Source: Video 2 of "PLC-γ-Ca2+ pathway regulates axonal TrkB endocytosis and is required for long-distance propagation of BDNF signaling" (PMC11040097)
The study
The authors grow embryonic rat cortical neurons in microfluidic chambers that separate cell bodies from axons. They apply the growth factor BDNF to the axons and test the role of its receptor TrkB, the enzyme PLC-γ and calcium in signalling from axon to cell body.

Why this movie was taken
It is the BDNF recording of a set of four; the others are a vehicle baseline, a baseline with the PLC-γ inhibitor U73122, and BDNF with U73122. Here BDNF (50 ng/ml) was added to the axonal compartment, with no inhibitor. Neurons were loaded with Fluo4-AM, a calcium dye that brightens when cytosolic calcium rises. Single panel, confocal, one field of axons; colours appear to be an intensity scale (blue dim, green brighter), but no key is given. The printed clock runs from 00:00:00 to 00:00:25, apparently seconds, over 52 frames; the methods state 60 s at 0.25 frames/s, which does not match. The scale bar has no stated length, and the direction of the cell bodies is not marked.

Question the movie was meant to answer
Does the calcium signal in axons change after BDNF is added and, if so, where and when?

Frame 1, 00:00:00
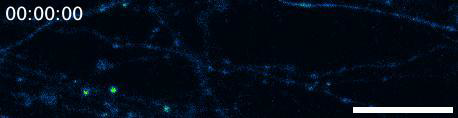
These axons have grown away from their cortical cell bodies into a separate fluid compartment, so BDNF applied here reaches only the distal axon. A resting axon holds cytosolic calcium near 100 nM by pumping it out of the cell and into the ER, with mitochondria buffering larger loads. In other work, BDNF-bound TrkB recruits PLC-γ, which cleaves PIP2 into diacylglycerol and IP3; IP3 then opens ER calcium channels, and calcium entry across the plasma membrane can add to the rise. The experiment asks whether BDNF evokes such a rise in the axon, an early step that could help carry its signal to the distant soma.

At this moment most axons appear to be near rest: Fluo4 is dim along the thin, crossing processes and slightly stronger in swellings that are probably varicosities, where greater volume alone gives more dye signal. One axon along the upper edge is brighter along its length, through higher calcium, more dye or greater thickness. A few compact spots are much brighter; they could be local calcium elevations, dye trapped in organelles, or debris from unhealthy axons. Fluo4 is not ratiometric, so only change over time can separate these. The frame does not show whether BDNF has already arrived, so it is not a certain pre-stimulus baseline.

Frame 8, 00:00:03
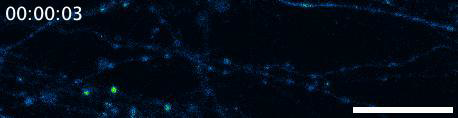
One thin axon appears to raise its calcium while most of its neighbours stay near rest. This axon, which runs from a large swelling toward the central crossing, was barely visible at first. Within about a second its varicosities and the neck of the swelling brighten, and they stay brighter through 3 s, with faint signal also appearing on the swelling's other side. A few swellings in the lower axons brighten too, less consistently.

A single action potential would usually give a shared, decaying transient, so this patchy, sustained rise fits local ER release or calcium entry better. Early TrkB–PLC-γ signalling could drive it, but so could spontaneous activity, and a slight focus shift could mimic it. The thick upper axon holds steady, so there is no field-wide response yet. The brightest compact spots also persist with only brief flicker, which favours trapped dye or a lasting calcium load over brief local transients.

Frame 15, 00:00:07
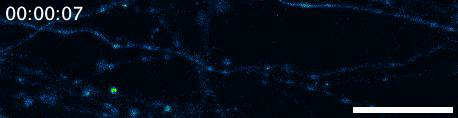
A second axon now raises its calcium, far more abruptly than the first, and the rise is entering from one end. The thin axon arching from the upper left toward the central crossing is faint until 6 s. Fluo4 then lifts slightly in its outermost visible part, and about half a second later, by the printed clock, that part is close to a high level, the arching stretch is about halfway up, the crossing has only begun to brighten, and the axon beyond is unchanged. This grading suggests that the signal started outside the field and is moving in. One action potential opening voltage-gated channels would raise the whole visible length within a frame, so a propagating calcium wave or a building train of spikes fits better. BDNF could have started it, but spontaneous activity is possible. A focus shift is less likely because the neighbours do not brighten with it.

The first axon's neck and varicosities have partly faded, so its rise was less sustained than I suggested. One compact spot also dims modestly from about 4 s, which could be a clearing calcium load or a small movement; the brightest spot persists.

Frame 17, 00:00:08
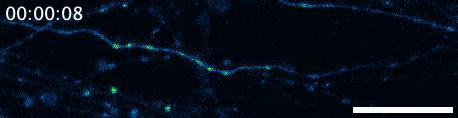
The calcium rise advances along the second axon as a front. The arching stretch and its varicosities reach a high level first, then, about half a second later, the crossing segment and the axon just beyond; farther along the rise is only beginning. The stretches already passed hold their level without dimming, so this is a step that spreads, with each segment switching to high calcium and staying there. A single spike would cross the field within milliseconds. A regenerative wave, with calcium and IP3 opening successive ER channels, fits better, although repeated firing with uneven calcium entry could also give staggered rises.

The varicosities are brightest, as they were before the front came, so their greater volume probably explains much of the difference, though they may also concentrate calcium channels or ER. The thick upper axon and most neighbours stay steady, so the response remains specific to one axon. Axonal TrkB–PLC-γ signalling could drive it, but this recording alone cannot exclude spontaneous activity. Without knowing where the somata lie, the spread cannot be called retrograde.

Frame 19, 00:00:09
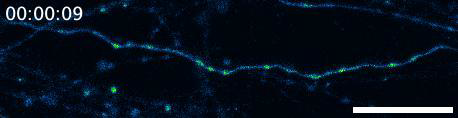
The calcium rise travels the rest of the way along the second axon as an ordered front. At 8 s the axon beyond the crossing was still low. Fluo4 then strengthens up to the low bend, and about half a second later the more distant varicosities and shaft rise, with the far end the last to follow. The front has crossed the visible length in a little over 2 s by the printed clock, at a nearly steady rate of roughly 1.8 scale-bar lengths per second, and it arrives as strong as it began. Diffusion alone would slow and shrink, because mobile buffers, pumps and mitochondria remove calcium on the way. In a model of neuronal calcium waves, stable waves driven by ryanodine receptors also settle to a constant speed, while failing ones slow and fade [PMC6045568]. Probably each segment here renews the signal, by IP3 or ryanodine receptors on the axonal ER or by entry along the membrane. Repeated firing explains this sequence less well.

The stretches behind the front stay high, so clearance has not begun to win there. The front ran one way from its entry point, with no sign of a source inside the field. The thick upper axon remains near its earlier level, which keeps the response axon-specific; its dependence on BDNF is still untested here.

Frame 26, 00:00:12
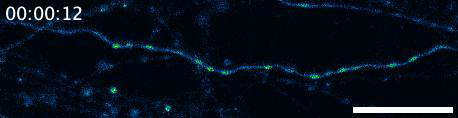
The second axon now holds its calcium high along its whole visible length: the front has passed, and from 9 to 12 s the signal settles into a plateau with only a slight fade. Small frame-to-frame variation at the varicosities is no larger than at a steady bright spot nearby, so it does not show separate local events, and no new front appears. Calcium supply is probably nearly matching removal by pumps, ER uptake and mitochondria. Continuing ER release, store-operated entry or repeated firing could sustain that supply; a single spike's calcium would usually be mostly cleared by now if the printed clock is right.

The stretch on the outer side of the arch looks weaker, but it started dimmer too, and its Fluo4 rises about three- to fourfold, as much as elsewhere. It is probably just thinner or less in focus, so the whole visible axon seems to have made the same switch. Neighbouring axons show no comparable rise, and the first axon's earlier signal continues to fade, so the response remains confined to this axon, and BDNF's role remains unproven.

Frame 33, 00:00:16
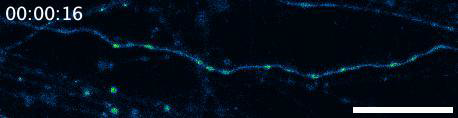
The second axon still holds its raised calcium, about seven seconds after the front passed by the printed clock. Its shaft and varicosities stay far above their early level along the whole path; the signal has slipped by only about a tenth of its rise, with no new front. A single release of stored calcium would probably be shrinking faster, so continuing entry, repeated ER release or ongoing firing seems more likely. Slow clearance or dye buffering could also prolong it. The first axon behaves differently: its neck and varicosities have lost more than half of their early rise, so its calcium is being cleared.

Separately, a compact swelling among the lower axons brightens from about 14 s, is strong by 15 s and stays so at 16 s. Its immediate neighbour, already bright, stays steady. A change in one swelling beside an unchanged one argues against a shared focus shift and suggests that each handles calcium locally, though the riser could be an unhealthy bead or something drifting into focus. The thick upper axon remains steady, so there is still no field-wide response.

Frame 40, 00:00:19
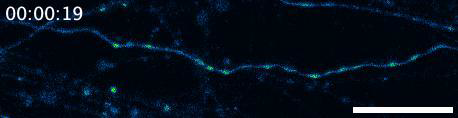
The second axon still holds its calcium plateau, now about ten seconds after the front passed by the printed clock. Its shaft stays raised along the whole path, including the outer stretch beyond the arch, and has lost a little over a tenth of its rise. Clearance is therefore winning only very slowly, which still fits continued calcium supply, though the recording cannot separate entry, ER release and repeated firing. In contrast, the first axon's varicosities are now close to their starting level, roughly 17 s after they rose. Other dim processes also fade somewhat, so slow focus drift may contribute, but it suggests that Fluo4 here can report recovery within this time.

The lower swelling that brightened near 14 s also falls: it declines from 16 s, is about halfway down by 17 s and levels off, slightly above its earlier level, by about 18 s, while its bright neighbour holds steady. Its rise was thus a local event of about three seconds, which makes a lasting load in an unhealthy bead less likely. Pumps and diffusion into the adjoining shaft could empty a small compartment this fast, but a bead drifting through focus would look similar. The thick upper axon remains unchanged.

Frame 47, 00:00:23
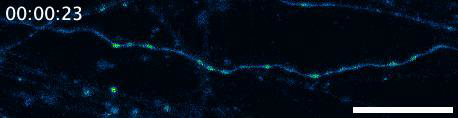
The second axon still holds its calcium plateau, now about 14 seconds after the front passed by the printed clock. Shaft and varicosities alike have drifted down by only about a sixth of their rise, and no second front appears. The small frame-to-frame changes at varicosities match those of an unchanging bright spot nearby, so they are probably imaging noise and give no evidence for local release. Supply and removal therefore still appear nearly balanced, with removal slightly ahead. A long-lasting source, such as sustained IP3 production with store-operated entry, could maintain this, as could continued firing or slow clearance. Because the clock and the stated frame rate disagree, the true duration, and so my argument against a single spike, is less secure than the order of events.

Among the lower axons, the swelling that pulsed near 14 s begins a second, weaker rise at about 22 to 23 s, in the same place as the first. Repeated local release or entry in one swelling could cause this, as could movement through focus. The thick upper axon and the brightest compact spot show no lasting change, so no field-wide response has developed and BDNF's role remains untested here.

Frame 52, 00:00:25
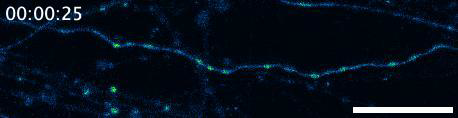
The second axon is still near its calcium plateau when the recording ends, about 16 seconds after the front passed by the printed clock. It has lost only about a sixth of its rise, spread fairly evenly along the visible length, so supply still almost matches removal and full recovery is never seen. Each segment switched to this state in about a second, which suggests a regenerative trigger followed by a slower maintaining process, such as store-operated entry, continued IP3 production or firing. The first axon, by contrast, has returned close to its starting level.

The lower swelling that pulsed near 14 s and rose again near 23 s dips slightly, then climbs in the last second almost to its first peak. Repeated local release or entry could cause this, as could a bead moving through focus.

The thick upper axon never responded. In the vehicle recording of the same field, this axon, the first axon and the swelling show no such rises, which favours BDNF as the trigger, although one recording cannot exclude a chance spontaneous event or an effect of adding fluid. The two U73122 recordings show a different field with no comparable wave, so they agree with a need for PLC-γ but do not prove it.

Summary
These axons rest with low cytosolic calcium, which pumps, ER and mitochondria maintain. In other work, BDNF-bound TrkB activates PLC-γ, and calcium then rises by ER release and by entry; in hippocampal terminals most of the rise is entry through TRPC or similar store-operated channels [PMC5364187]. At 0 s most axons here were dim. By 3 s one thin axon brightened modestly, then faded to near its starting level by about 20 s. From about 6 to 7 s a calcium front entered a second axon from outside the field, reached the arching stretch at 7 s, passed the crossing by 8 s and reached the far end at 9 s. Its nearly steady speed and undiminished strength suggest a signal renewed along the axon, perhaps by ER release or calcium entry, rather than diffusion or one action potential. From 9 to 25 s the axon held a plateau that lost only about a sixth of its rise, so supply nearly matched removal, or clearance was slow. A lower swelling pulsed for about three seconds from 14 s and rose again near 23 and 25 s. The thick upper axon barely changed. These times follow the printed clock, which disagrees with the methods.

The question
Yes, in one axon strongly. It goes from faint at 0 s to high along its visible path between 7 and 9 s, and stays so to 25 s. A first axon and a lower swelling show weaker rises, while the thick upper axon stays steady. A focus shift cannot readily produce the ordered front.

The vehicle recording shows the same field, and there this axon, the first axon and the swelling stay flat. That favours BDNF as the trigger, but with one recording per condition a chance spontaneous wave, or an effect of adding fluid, remains possible. The U73122 recordings show a different field with no comparable wave after BDNF, which agrees with a need for PLC-γ without proving it. The movie does not show when BDNF arrived, so latency cannot be read. Without the soma direction, the spread cannot be called retrograde; a retrograde calcium wave has been suggested as one way axonal BDNF could activate CREB early in the soma [PMC9977295].

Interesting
1. The second axon switches to a lasting high-calcium state, while the first axon rises and recovers. A regenerative trigger may hand over to sustained entry or firing in one and not the other. I am confident of the plateau, not its mechanism or true duration. Longer, time-stamped imaging with calcium-free medium, store-operated channel blockers or tetrodotoxin would separate these.

2. The front keeps a nearly constant pace, roughly 1.8 scale-bar lengths per second, through varicosities and shaft alike. Varicosities are brightest, but they were so beforehand and their flicker is no greater than imaging noise, so volume may explain them. I am confident of the order and steadiness, and unsure of the speed in micrometres. Faster imaging with a known scale and blockers of IP3 and ryanodine receptors would test how it is renewed.

3. Only one axon responds strongly, though its neighbours share the same medium. Surface TrkB, ER state or excitability may differ between axons, or the wave may have begun elsewhere on this axon, outside the field. I am fairly sure of the selectivity within this field. Live TrkB labelling, a wider field and repeated local BDNF pulses would help.

